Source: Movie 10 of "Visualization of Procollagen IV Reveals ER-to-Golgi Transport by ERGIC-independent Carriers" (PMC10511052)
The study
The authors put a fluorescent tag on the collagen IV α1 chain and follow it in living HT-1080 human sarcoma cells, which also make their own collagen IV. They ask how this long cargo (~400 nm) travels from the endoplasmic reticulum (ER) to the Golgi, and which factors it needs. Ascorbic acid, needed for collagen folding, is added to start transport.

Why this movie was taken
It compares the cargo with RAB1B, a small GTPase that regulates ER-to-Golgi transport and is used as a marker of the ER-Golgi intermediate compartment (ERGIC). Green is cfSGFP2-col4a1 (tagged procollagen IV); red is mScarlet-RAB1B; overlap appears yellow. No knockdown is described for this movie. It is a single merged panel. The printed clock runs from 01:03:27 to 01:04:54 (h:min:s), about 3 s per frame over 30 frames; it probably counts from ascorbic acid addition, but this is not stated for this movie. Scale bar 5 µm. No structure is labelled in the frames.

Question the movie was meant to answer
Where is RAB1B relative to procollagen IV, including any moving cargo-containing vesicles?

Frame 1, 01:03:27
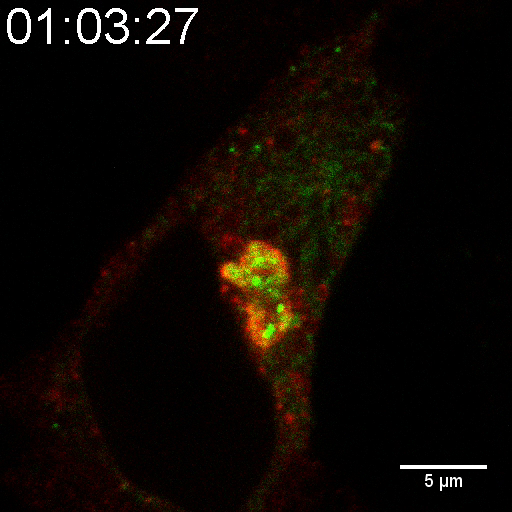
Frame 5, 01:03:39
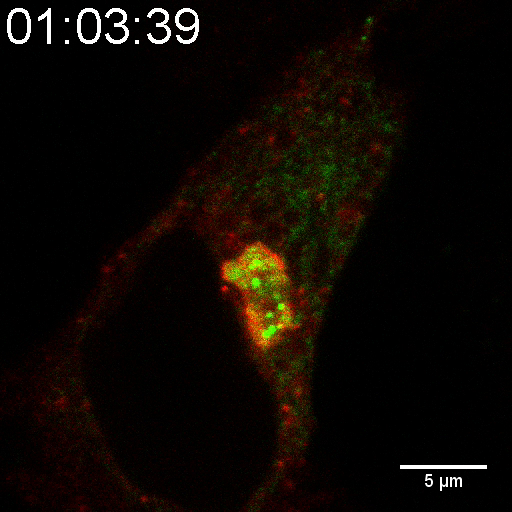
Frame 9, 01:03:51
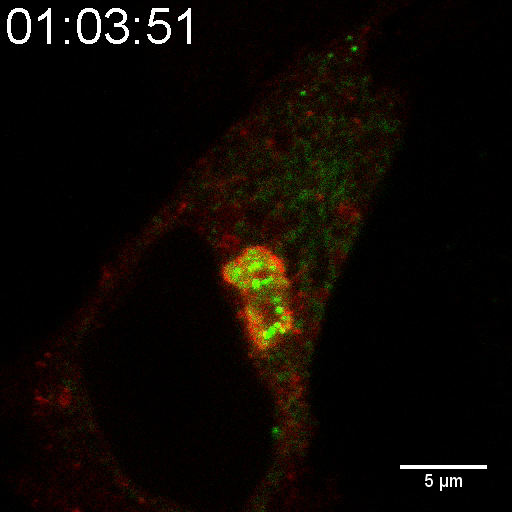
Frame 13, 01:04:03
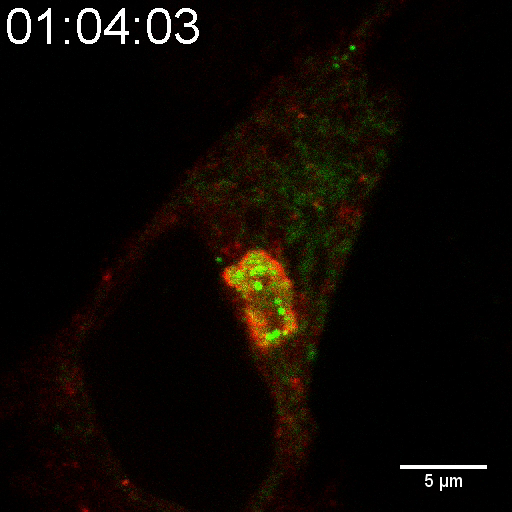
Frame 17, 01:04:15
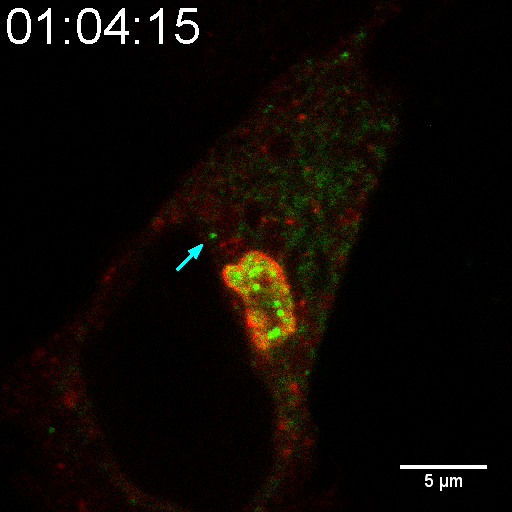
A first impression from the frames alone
Bright moving procollagen IV carriers lack detectable RAB1B, while RAB1B puncta in the same cytoplasm hold little cargo. Seen: the arrowed carrier (frames 15-17), the margin carrier (frames 19-22) and the late margin carrier (frame 30) show cargo without RAB1B contrast, although separate RAB1B puncta are clearly visible in the same frames, so detection of RAB1B-rich structures is adequate. Established: RAB1B marks ERGIC and cis-Golgi, and in the classic model ER-to-Golgi cargo passes through such membranes. Inference: long cargo may move in a carrier that is not a RAB1B-rich ERGIC element, or some of these carriers are post-Golgi. The movie alone cannot separate these.

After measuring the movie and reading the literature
Moving collagen IV carriers lack detectable RAB1B
In one cell, bright packets of collagen IV carry no RAB1B that can be told from background, as the source paper itself reports; whether those packets are heading to the Golgi or leaving it cannot be read from this movie.

What this movie cannot show comes first: where the carriers come from. That needs Golgi bleaching, synchronised release or a post-Golgi marker together with RAB1B, and none is in the file. My substitute, automatic tracking, failed. Twelve of 16 tracks ended farther from the Golgi, but the bias is not significant (p=0.077; 7 of 10 outside the tip, p=0.34), and shuffled frames give about as many tracks (mean 12.9). I make no claim about direction from it.

What is seen is solid. At 135 bright cargo detections in this one cell, raw red was slightly above background, but the blue channel, which should be empty, rose equally (red 10.3, blue 10.2, green 88). The small red signal is therefore display leakage. After subtraction, carriers are no redder than nearby random positions (1.70 versus 2.41; 4 of 135 above the random 95th percentile). Bright RAB1B puncta have a median of 69, so RAB1B-rich carriers would have been seen; a single carrier with under about a fifth of that would not. Channel delay does not explain the absence.

Some measurements lean the other way. Two of 135 detections look co-positive. RAB1B puncta hold a little more green than background (6.44 versus 2.24), so 'little cargo' fits better than 'none'. In Movie 8 (ERGIC53), 8.5% of detections exceed the random limit, slightly above chance; Movie 9 (RAB1A) gives 3.4%. The α1-antitrypsin control with ERGIC53 gives 28.9%, so the measurement finds overlap when it is there. Movie 11, the only other RAB1B movie, was not cleanly testable.

The finding is the paper's own. It counts 9 of 169 vesicles with RAB1B and plots a line scan of this same arrowed carrier in Suppl. Fig. 8B. A later paper from the group restates it and finds RAB1B on more than half of procollagen X vesicles.

The first reader's hedge, ERGIC-independent carriers or post-Golgi carriers, stays open. The authors' arrowed carrier approaches the Golgi (2.5 to 0.3 µm from the mask), and inbound vesicles are seen after bleaching in Fig. 2A. Yet 68 of 135 bright detections sit at the protrusion tip, as Golgi-to-surface carriers do in Suppl. Fig. 6, and the RAB1 legend states no bleaching. I infer a mixed population (about 60%) with an unknown post-Golgi share. Absence of detectable RAB1B is shown; independence from RAB1 is untested here. Little is new beyond a leak-corrected check and this caveat.

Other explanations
(1) All or nearly all carriers are ER-derived and RAB1-independent (the paper's reading): for, the inbound arrowed carrier, Fig. 2A, low co-localisation counts with three markers; against, tip enrichment. About 25%.
(2) All are post-Golgi: for, tip enrichment, Golgi already loaded; against, inbound arrowed carrier, although a carrier can reverse. About 15%. (Mixed 60%, (1) 25% and (2) 15% sum to 100%.)
(3) Trace or transient RAB1B below detection: for, single-carrier limit about a fifth of a bright punctum, untagged RAB1 unseen; against, the mean is at background. About 30%, compatible with any of the above.
(4) Channel delay hides overlap: against, no excess of red spots within 0.9 µm. About 3%.
(5) Display artefact creates the absence: against, leakage adds red rather than removing it. About 2%.

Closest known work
Nearest: PMC10511052 (opened; the source): same cell, same carrier, same conclusion. What is added here is only a position-randomised, leak-corrected check of one cell.
PMC11930776 (opened, passages): same group, procollagen X, more than half of vesicles carry RAB1B; restates that procollagen IV carriers lack ERGIC membranes. Different cargo, opposite result.
PMC7390636 (opened, passages): RUSH cargo leaves ER exit sites in Rab1-labelled, Rab1-dependent carriers; contrasting case.
PMC4709264 and PMC4976911 (not opened; search abstract openings only): ERGIC recruitment for procollagen VII; Rab1b dynamics.

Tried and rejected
Outward movement of carriers was rejected: shuffled frames give as many tracks, and the bias is not significant. The first spot analysis was contaminated by the scale bar and discarded. Uncorrected red suggested weak RAB1B on carriers (+7.8 above random; red spot within 3 px 26.5% versus 4.8%); the empty blue channel showed leakage and the excess vanished after correction. Splitting tracks into outward (84 detections) and inward (27) gave red minus blue of -1.47 and 0.74, both at background, but those groups rest on unreliable links. Repeated display frames in Movies 8, 9 and 11 were collapsed. The group's 2022 procollagen III paper was not found by search.

